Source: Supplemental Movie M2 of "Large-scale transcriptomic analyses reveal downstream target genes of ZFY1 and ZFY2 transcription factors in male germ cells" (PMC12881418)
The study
The authors compare male germ cells and sperm from wild-type (XY) mice and from mice lacking the Y-linked zinc finger genes Zfy1, Zfy2 or both (Zfy DKO), all on a C57BL/6 background, to learn what these genes do in sperm formation.

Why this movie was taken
It is part of the sperm quality assessment, in which live sperm are sorted into progressively motile (fast, linear path), non-progressively motile (change location, but slowly and often in circles) and stationary motile (tail beating or head twitching on the spot). Movies M1 and M2 are cited together for wild-type and Zfy DKO; this one is most likely Zfy DKO, judged from the order and the frames, as the caption does not say. It is a single transmitted-light field with no fluorescent marker; the paper calls its matching still images phase contrast. Zfy DKO epididymal samples also contain round cells that are not sperm. Time interval, playback speed and scale are not given.

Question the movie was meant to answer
Do the sperm in this sample move, and if so, in what way?

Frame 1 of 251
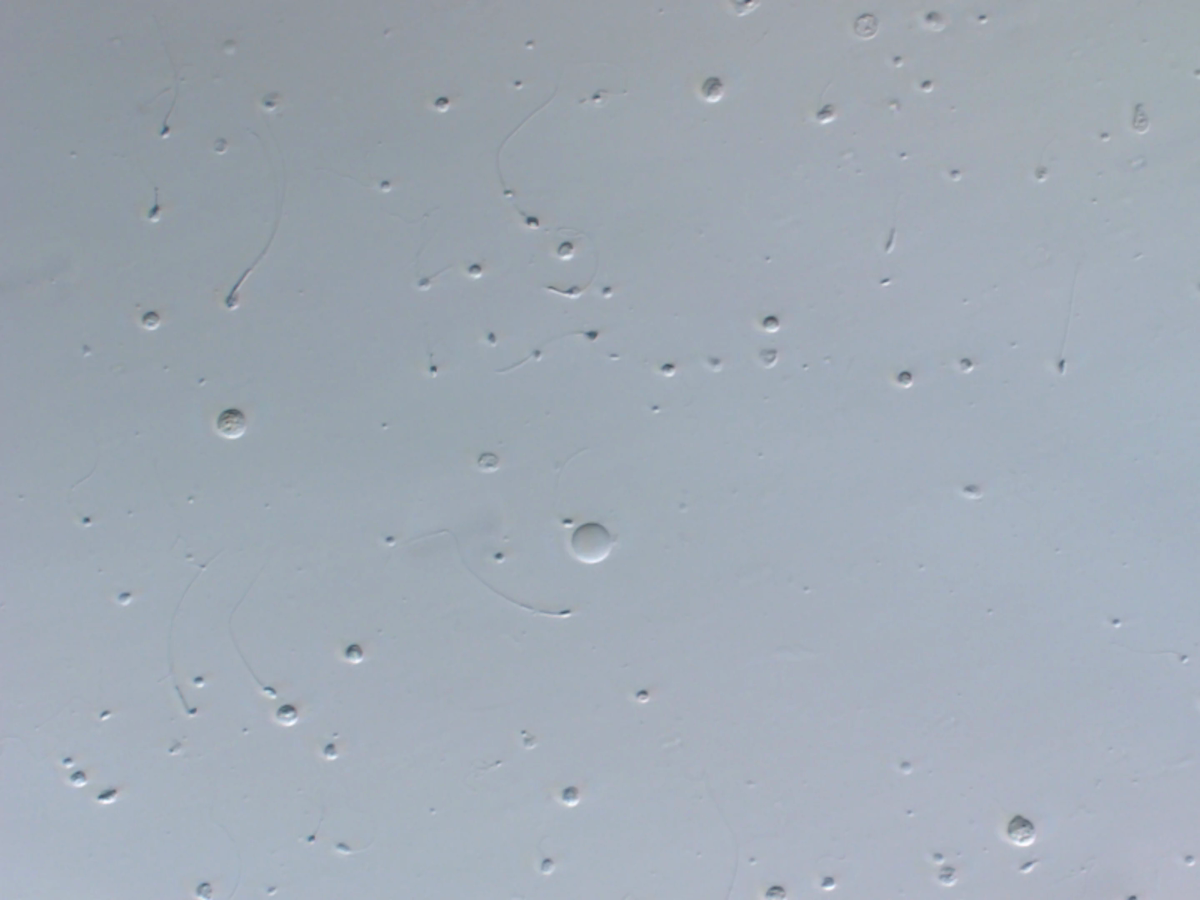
These are mouse sperm released from the epididymis, most likely from a Zfy DKO male, mixed with many cells and fragments that never became sperm. A normal mouse sperm has a hooked head carrying compact DNA, a midpiece wrapped in mitochondria, and a long flagellum. Dynein motors slide the axoneme's microtubule doublets against each other, and regulated, alternating sliding bends the tail into waves that push the cell forward. Losing ZFY1 and ZFY2, which are transcription factors, would act earlier, in the testis, by changing the genes that germ cells use to build these parts.

The sample looks poor in sperm: only a modest number of cells have a clear tail, while round bodies of many sizes, some granular, lie among them. The larger ones are probably immature or degenerating germ cells shed from the testis, though unlabelled contrast cannot identify them. Several heads look small and blunt rather than hooked, and some flagella curve strongly or curl back. One tail carries a bead partway along, possibly a retained cytoplasmic droplet or an adhering fragment.

A curved tail could be beating or rigid, so this frame cannot reveal motility. The following frames will test whether flagella bend, and whether that bending carries any cell forward.

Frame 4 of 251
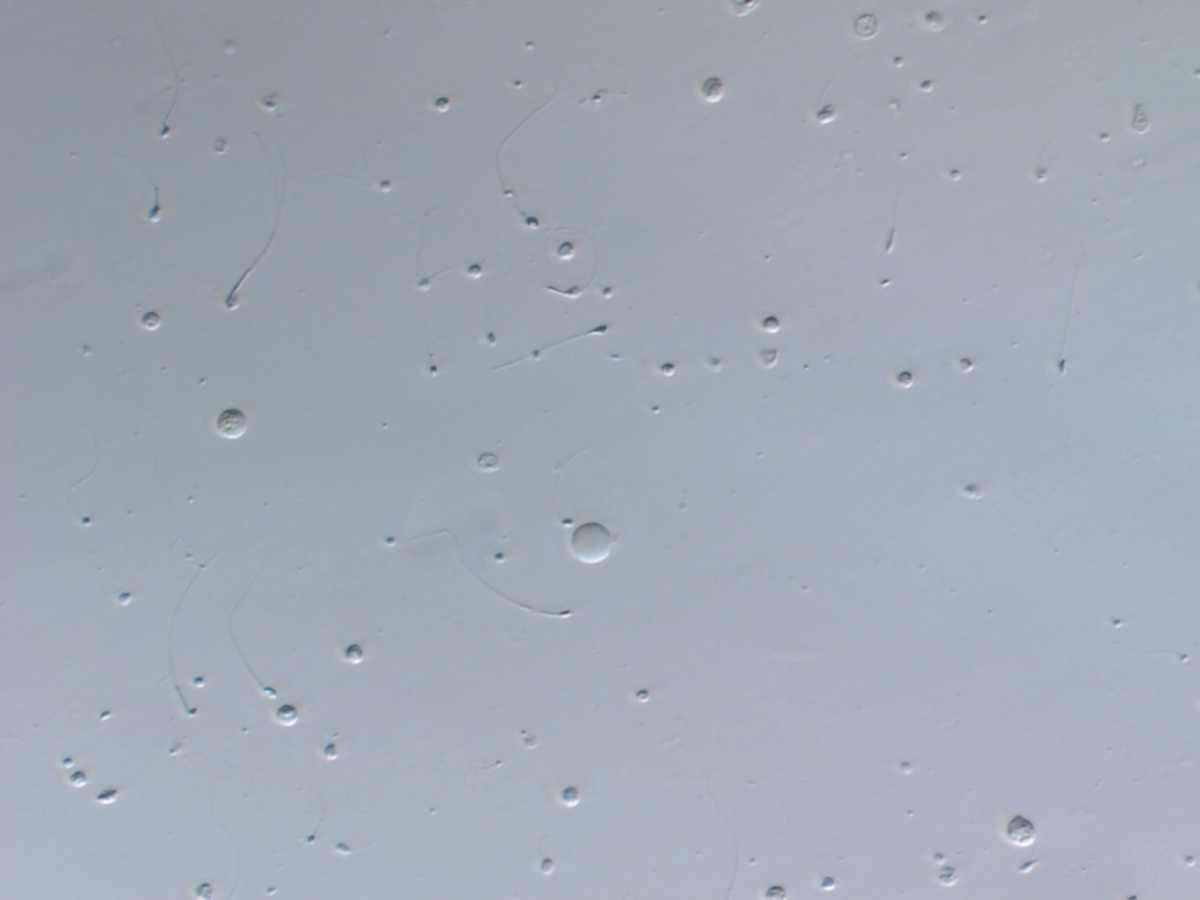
One sperm near the middle of the field is alive and bending its flagellum: its tail goes from a shallow S to almost straight over these few frames, and its head swings to the side and slightly outward. A smooth change of shape along the tail, while neighbouring cells hold still, points to the cell's own dynein-driven sliding rather than fluid drift. The axoneme in this cell must therefore still have working motors and enough ATP to run them.

The bend has not yet produced swimming. The small body partway along the tail stays in place while head and tail tip both extend away from it, as expected if the flagellum straightens about a fixed point. That body may be a droplet stuck to the glass, or debris trapping the tail.

The other clearly visible long-tailed sperm keep their curves, so those flagella are probably immotile or paused, though the interval is too short to tell which.

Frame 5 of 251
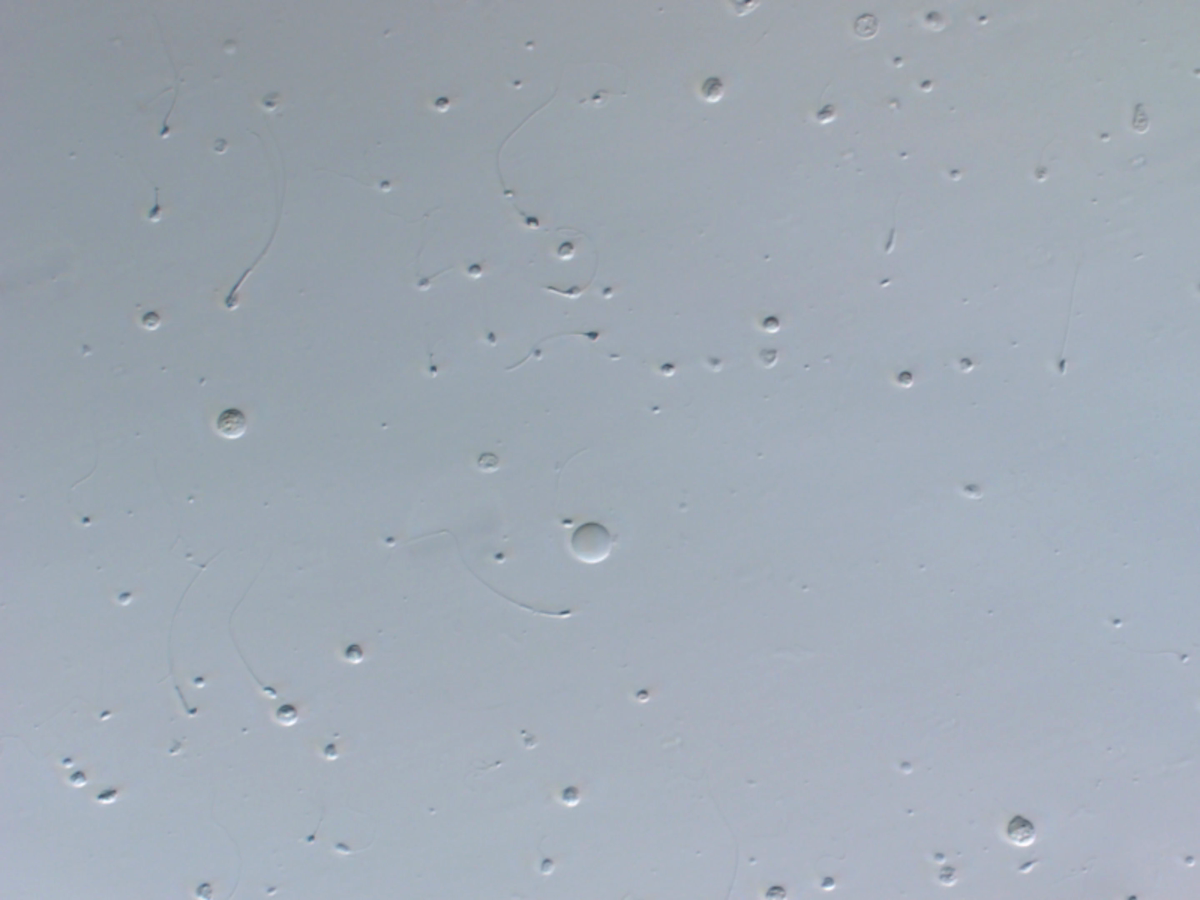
The tethered sperm near the middle bends its flagellum again right after straightening, so it is beating rather than relaxing once into a resting shape. The tail now arches between head and bead, and both the head and the tail tip are drawn back toward the bead. An inextensible flagellum would shorten end to end in this way as it curves. Dynein activity is probably switching between sets of doublets across the axoneme, the alternation that makes a beat.

The bead again holds its place while the head gives back its outward shift, so this cell fits stationary motility so far: force is produced, but no net travel. Tethering and a weak or abnormal beat remain hard to separate.

The nearest neighbours, including the sperm whose tail loops around a round body just beside this one, keep exactly the same shapes, so the stroke belongs to this cell alone.

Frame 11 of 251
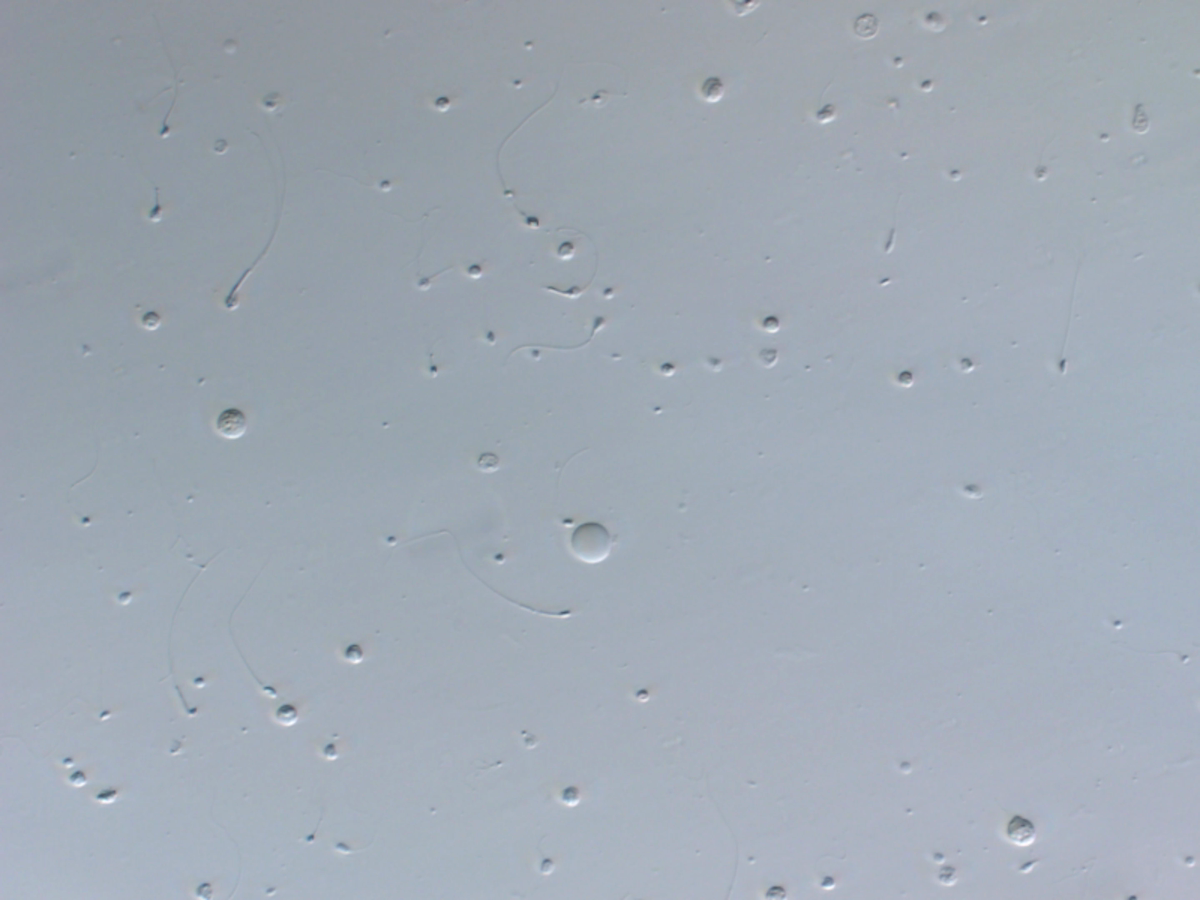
The tethered sperm keeps beating, and then switches the side to which its flagellum bends. Twice it repeats one sequence, arching between head and bead with the bulge toward the neighbour whose tail is looped, then straightening as the head swings outward; matching shapes return three frames apart. After the second straightening, the tail forms a deep bend that bulges to the other side, and the head tips sharply toward that neighbour. Dynein may have changed which set of doublets dominates. Alternatively, the cell may have rolled half a turn about its long axis, which would flip our view of a lopsided beat; mouse sperm with an asymmetric beat are known to roll like this (PMC4354980). One reversal cannot separate the two.

The bead barely shifts through all of this, so the cell spends ATP with almost no travel: stationary motility so far. The other long flagella hold their curves, which makes immotility more likely than a brief pause.

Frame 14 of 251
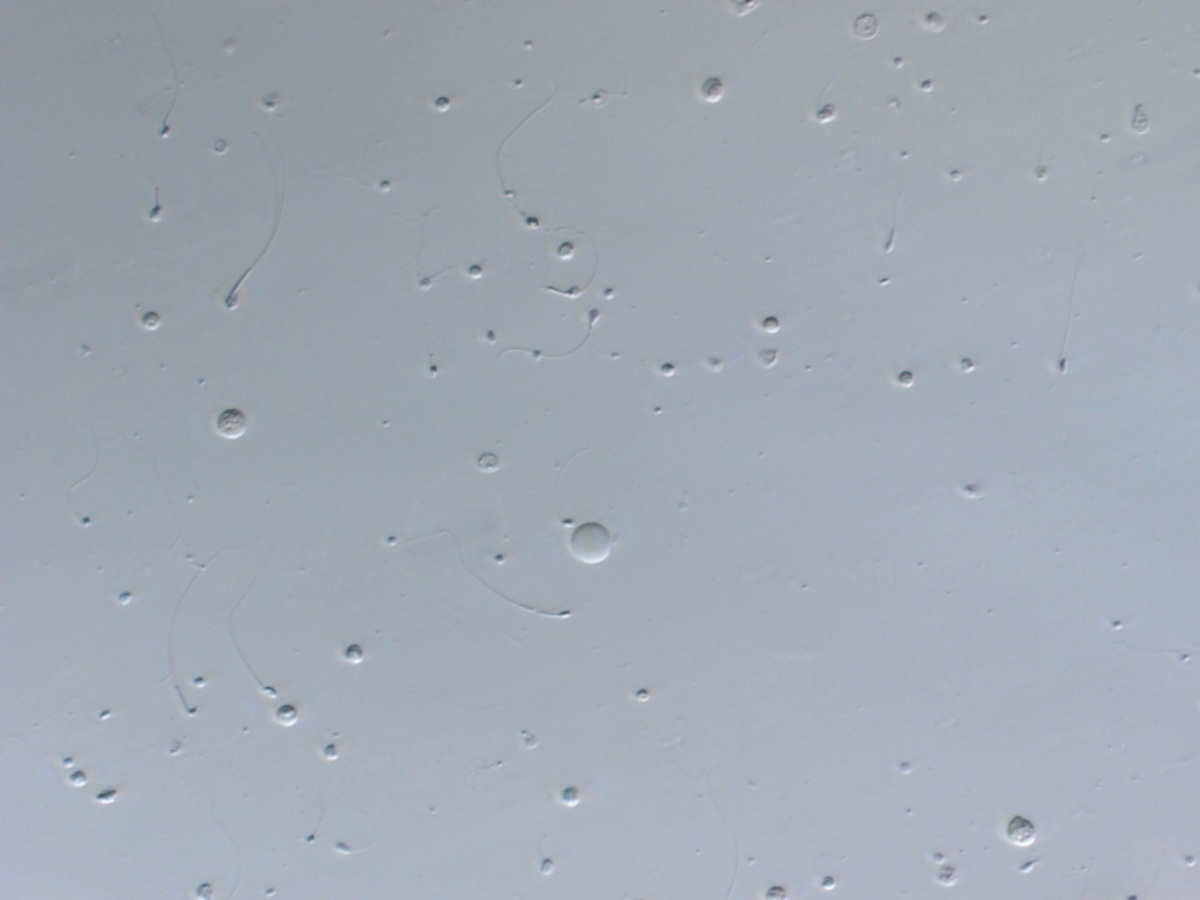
The tethered sperm goes on beating, and its bends now look like a wave travelling down the tail. A tight bend near the head becomes a deep U closer to the bead while the end of the tail hooks the opposite way. The front of the tail then straightens as the head swings outward, before a broad arch forms again. This order suggests that dynein-driven sliding is passed from base to tip, although sparse sampling of a faster beat could imitate it. Opposite curves on either side of the bead also show that the tail beyond the attachment still bends, actively or by being driven from upstream.

The switch of side in my last note persists. Every bend between head and bead now bulges away from the looped neighbour, opposite to the arches of the first beats, so it was not a single odd stroke. The beat appears biased to one side at a time.

The bead stays put, so the cell remains close to stationary. The other clearly visible long flagella keep their shapes, further favouring immotility.

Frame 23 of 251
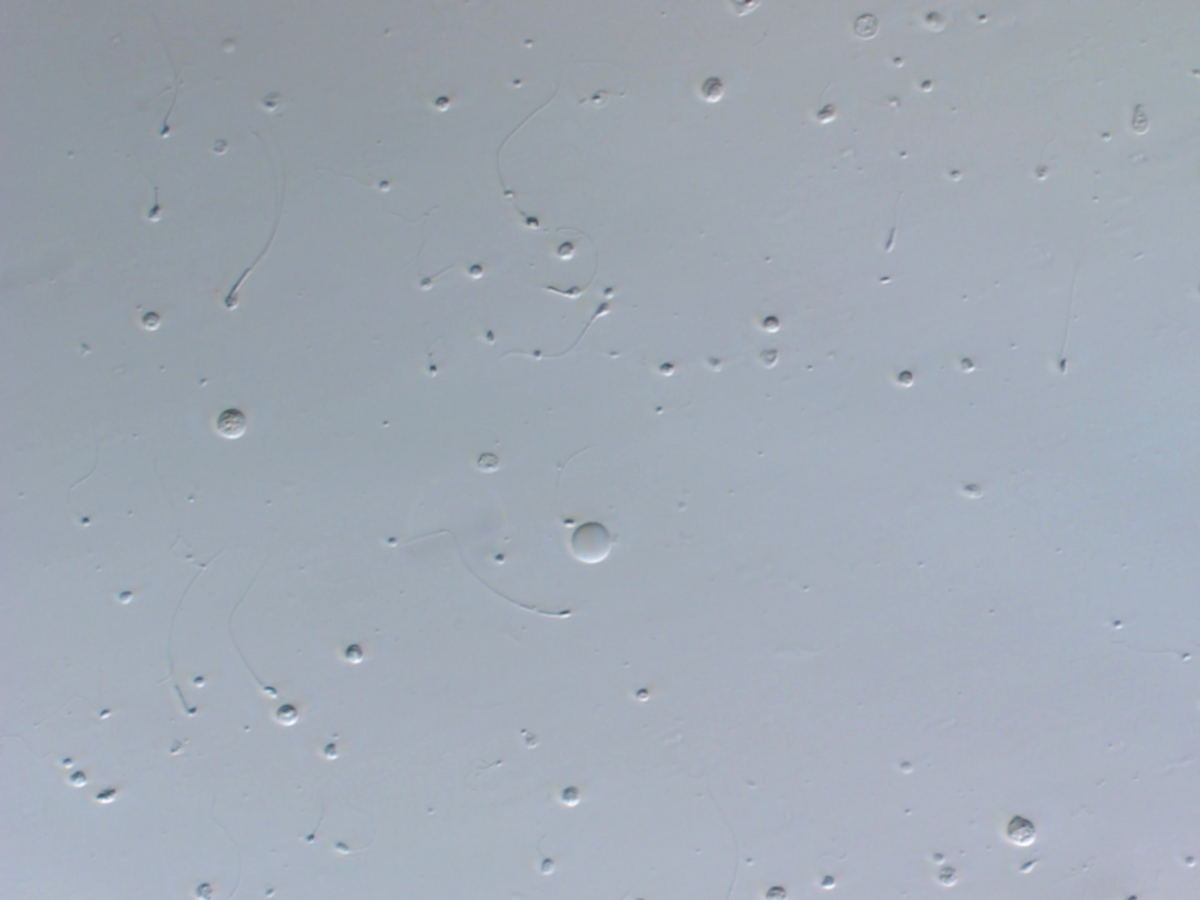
The tethered sperm keeps a fairly steady rhythm, so its axoneme still organises repeated dynein switching and has ATP to sustain it. The tail stretches out with the head swung outward, folds into a deep U between head and bead while the end beyond the bead curves the opposite way, then extends and folds again. Similar shapes return about every three frames, although a faster true rhythm could still be hidden. The repeated pairing of opposite curves also strengthens the case for a bend travelling along the tail. Each U still bulges to the same side, so the bias of the beat has held for several cycles.

The bead holds its place, and the head comes back to nearly the same range; at full extension it lies only slightly farther from the bead, by roughly a third of a head length. Most of the force therefore swings the cell around its attachment. A working beat makes tethering a larger part of the explanation for its lack of travel. The other clearly visible long flagella remain unbent through these cycles, so they look immotile.

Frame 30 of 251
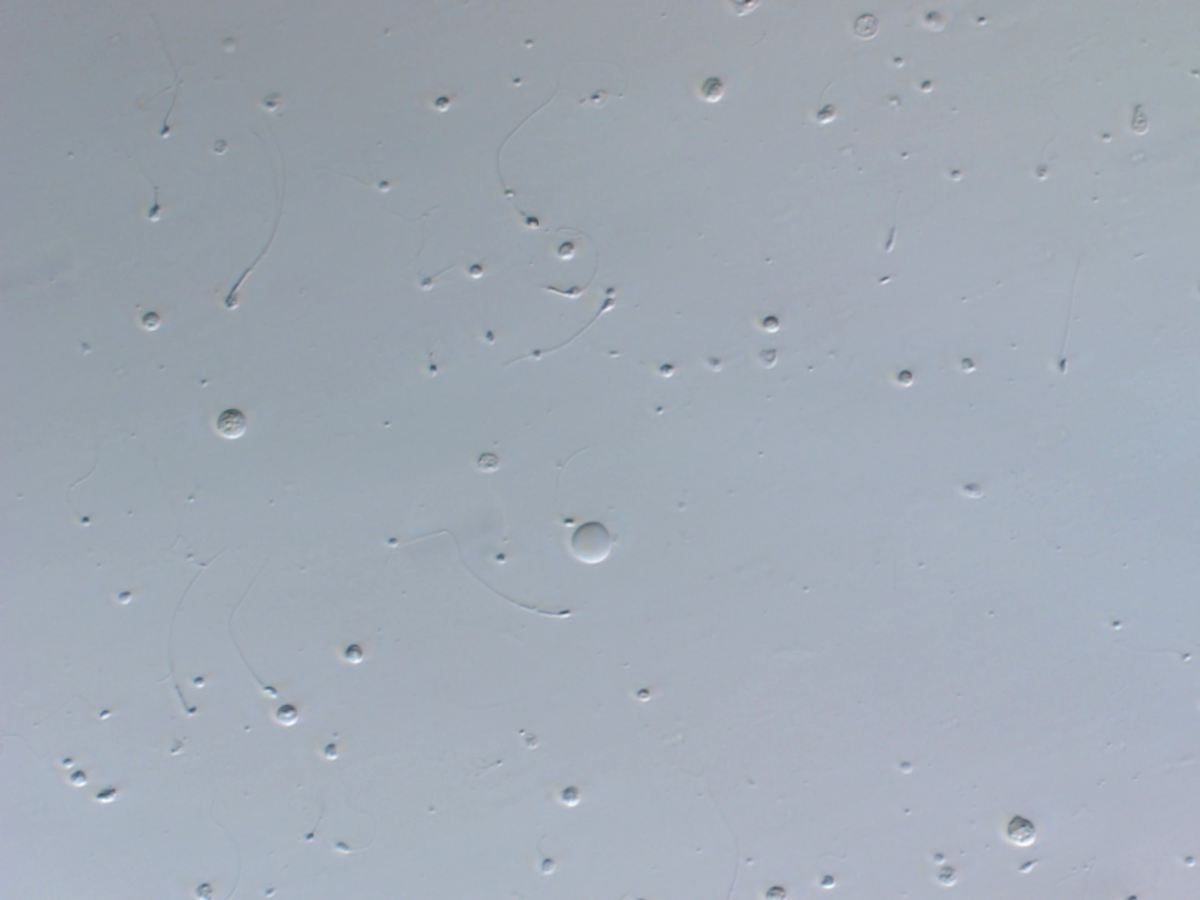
The tethered sperm completes roughly two more beats with no sign of tiring, so its axoneme is still supplied with ATP and its dynein switching remains organised. The flagellum stretches out, folds into a deep U, opens into a shallow arch, then bends deeply again before ending extended. During the second fold, the curve sharpens closer to the bead while the free end turns the opposite way; as the cell extends, that end straightens too. This again fits a bend passing from base to tip.

The bead stays fixed, but it does not hold the tail perfectly. At this extension the head lies about three quarters of a head length farther from the bead than at frame 10, so the flagellum may be slipping slowly past it under the cell's own thrust.

The other clearly visible long flagella keep their curves. Faint filaments are now easier to see on a few small-headed cells; this is probably clearer image detail rather than tail growth or beating. My early impression of few tailed cells may therefore be an undercount, but it does not add motile ones.

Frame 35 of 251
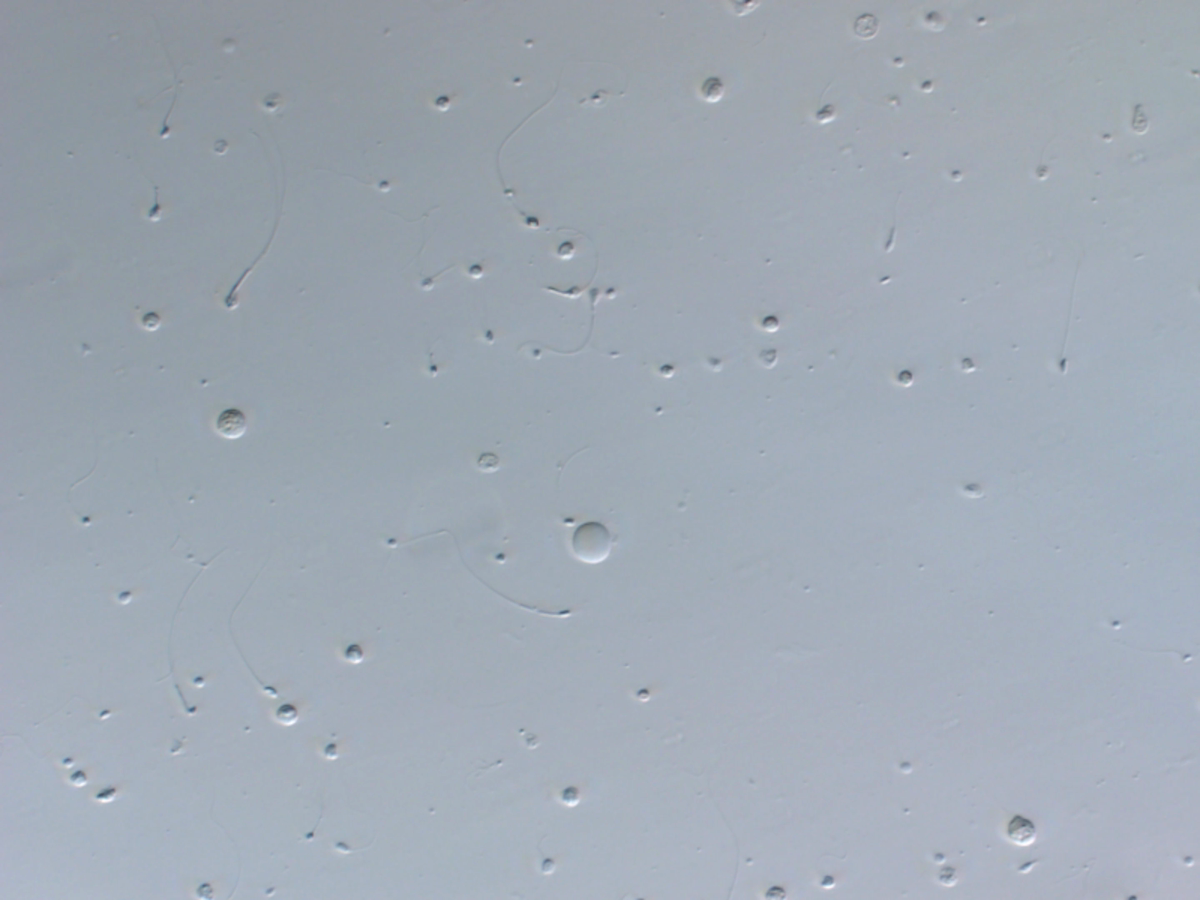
The tethered sperm completes one beat and most of another, and its axoneme repeats the same order of bending both times. From an extended tail, a bend forms just behind the head, deepens into a U nearer the bead while the end beyond hooks the opposite way, and then opens as the head swings back out. Matching shapes return about three frames apart. This consistency supports regular dynein switching passed from base to tip, although a faster true beat remains possible.

The cell is also drawing its tail past the bead. At full extension the head has moved more than a head length farther from the bead than in the first beats, and the stretch of tail beyond the bead has shortened by nearly as much. That trade is what forward thrust through a loose attachment would give, and straightening alone would not.

The small round body beside the head stays put as the head swings away and returns, so it is a separate object, probably stuck down. Even the curved flagellum within reach of this swinging head keeps its shape, so that neighbour shows neither active beating nor visible passive bending in the stirred fluid; the other clear flagella are also still.

